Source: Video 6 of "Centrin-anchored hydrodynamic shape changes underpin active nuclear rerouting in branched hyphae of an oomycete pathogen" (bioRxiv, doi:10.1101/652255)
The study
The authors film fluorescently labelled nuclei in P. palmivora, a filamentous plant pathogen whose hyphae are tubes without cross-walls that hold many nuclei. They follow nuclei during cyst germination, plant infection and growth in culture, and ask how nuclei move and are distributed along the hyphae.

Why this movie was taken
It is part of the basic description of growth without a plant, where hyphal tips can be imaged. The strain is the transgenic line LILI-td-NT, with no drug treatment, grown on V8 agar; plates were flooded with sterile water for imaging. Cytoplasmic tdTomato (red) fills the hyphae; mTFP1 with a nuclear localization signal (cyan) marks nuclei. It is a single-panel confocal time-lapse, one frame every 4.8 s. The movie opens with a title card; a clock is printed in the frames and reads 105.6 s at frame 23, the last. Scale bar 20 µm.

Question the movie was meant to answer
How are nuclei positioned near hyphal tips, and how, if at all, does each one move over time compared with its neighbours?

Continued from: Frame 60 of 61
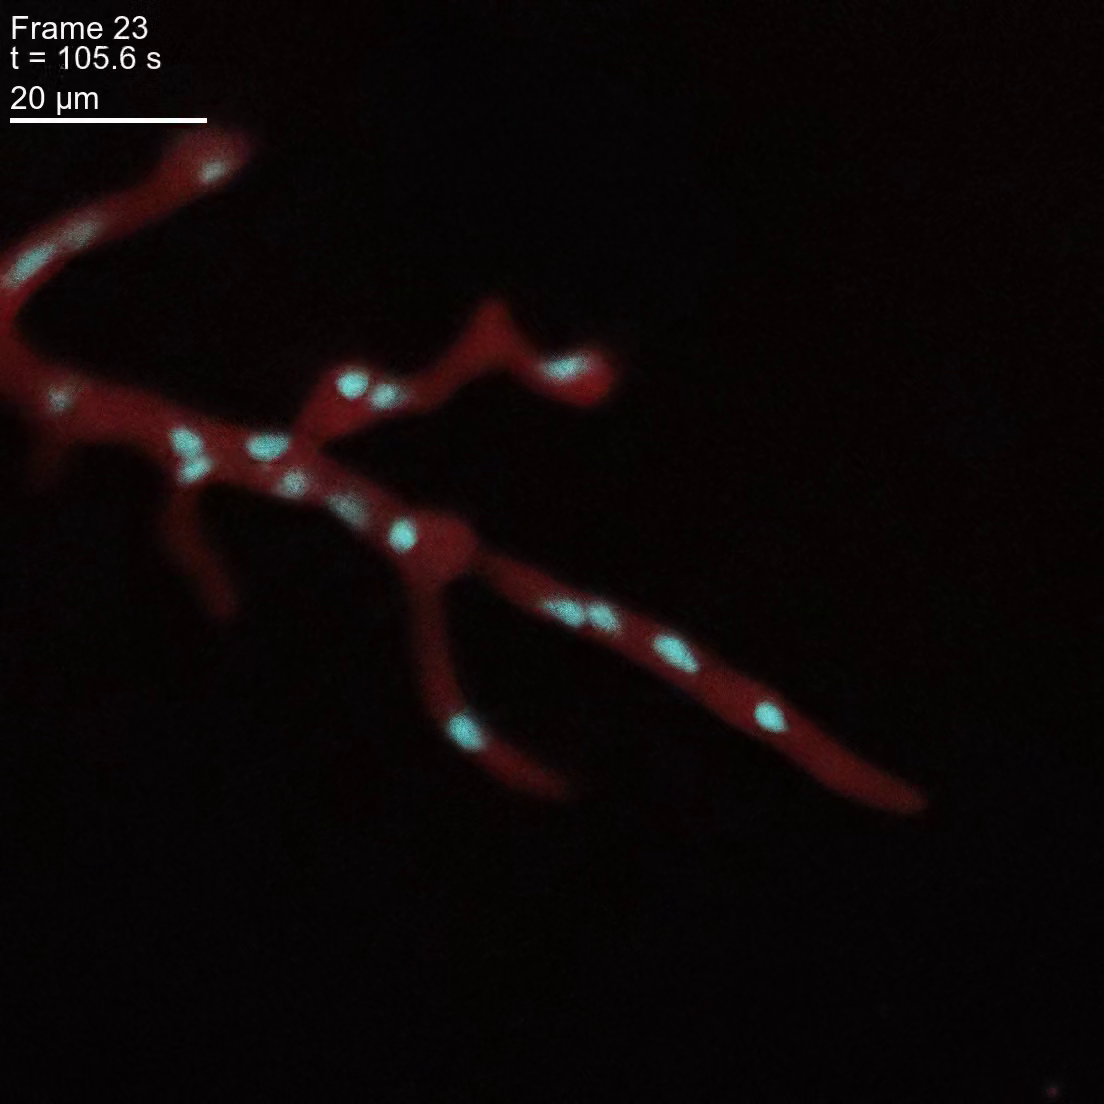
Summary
*P. palmivora* keeps many nuclei in one shared cytoplasm and moves them mostly tipward, but at individual speeds. In the long hypha, between 9.6 and 105.6 s, the apex grew about 7 µm (4–5 µm/min) while its leading nucleus moved about 5 µm, so the nuclear-free tip lengthened from 16 to 18 µm. A trunk nucleus stretched into a spindle at 24 s, passed through the fork, shortened to an oval in the branch by 52.8 s and was round by 81.6 s. Another left the rear cluster and travelled about 20 µm between 24 and 105.6 s, overtaking a slow neighbour; a second followed on the same side. A nucleus already at the base of one side branch at the start advanced about 13 µm in all, then slowed to its apex's pace, while another side branch stayed visibly empty. In the hypha farthest back, the nucleus nearest the tip probably reversed: it slipped back about 1.4 µm in the last 24 s while the tip stood still. The cytoskeleton probably moves individual nuclei, with flow contributing, but neither was labelled.

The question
The movie answers how nuclei are positioned and move in part. It clearly shows that spacing is not fixed: tip setbacks range from a few micrometres to about 18 µm, and neighbours move at different speeds. In the long hypha, nuclei follow the apex loosely and keep their order (frames 35–60). In the trunk, one overtakes another (frames 39–55), and two fast nuclei keep moving while the rearmost barely does (frames 55–60). Uniform bulk flow therefore cannot explain all the motion. Reversal rests on one short, dimming case; that nucleus can be followed beside a second one that fades in place, but tilting out of focus could mimic part of its retreat. The movie covers one group of hyphae for under two minutes and does not identify the forces.

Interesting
1. Fast nuclei taper at their leading end and become compact as they slow (frames 35–60), while the slow leading nucleus of the long hypha stays nearly round. This suggests a pull at one point on the envelope. I am moderately confident of pulling; squeezing at the fork could add to it, and the slow two-lobed body tapered at its rear instead (frames 50–55), so anchoring behind may stretch nuclei too. Label microtubules and actin, then depolymerize each separately.

2. Setback may depend on growth. The two clearly growing tips end with nuclei 12–18 µm behind, whereas the lumpy branch grows about 0.5 µm and its front nucleus closes from roughly 9 to 5 µm, and the non-growing hypha farthest back has one within about 3 µm at the start. Growth machinery may hold nuclei back, or nuclei may simply catch up with stalled tips. Confidence is low, with few tips. Measure setback across many tips while pausing and restarting growth.

3. The two-lobed body in the long hypha resolves into two nuclei about 3 µm apart (frames 35–60). It held about twice the leading nucleus's mTFP1 from the start and its total area hardly changed, which fits touching nuclei parting, but a large nucleus finishing division would look similar. Longer 3D imaging with labelled histone and spindle would tell.

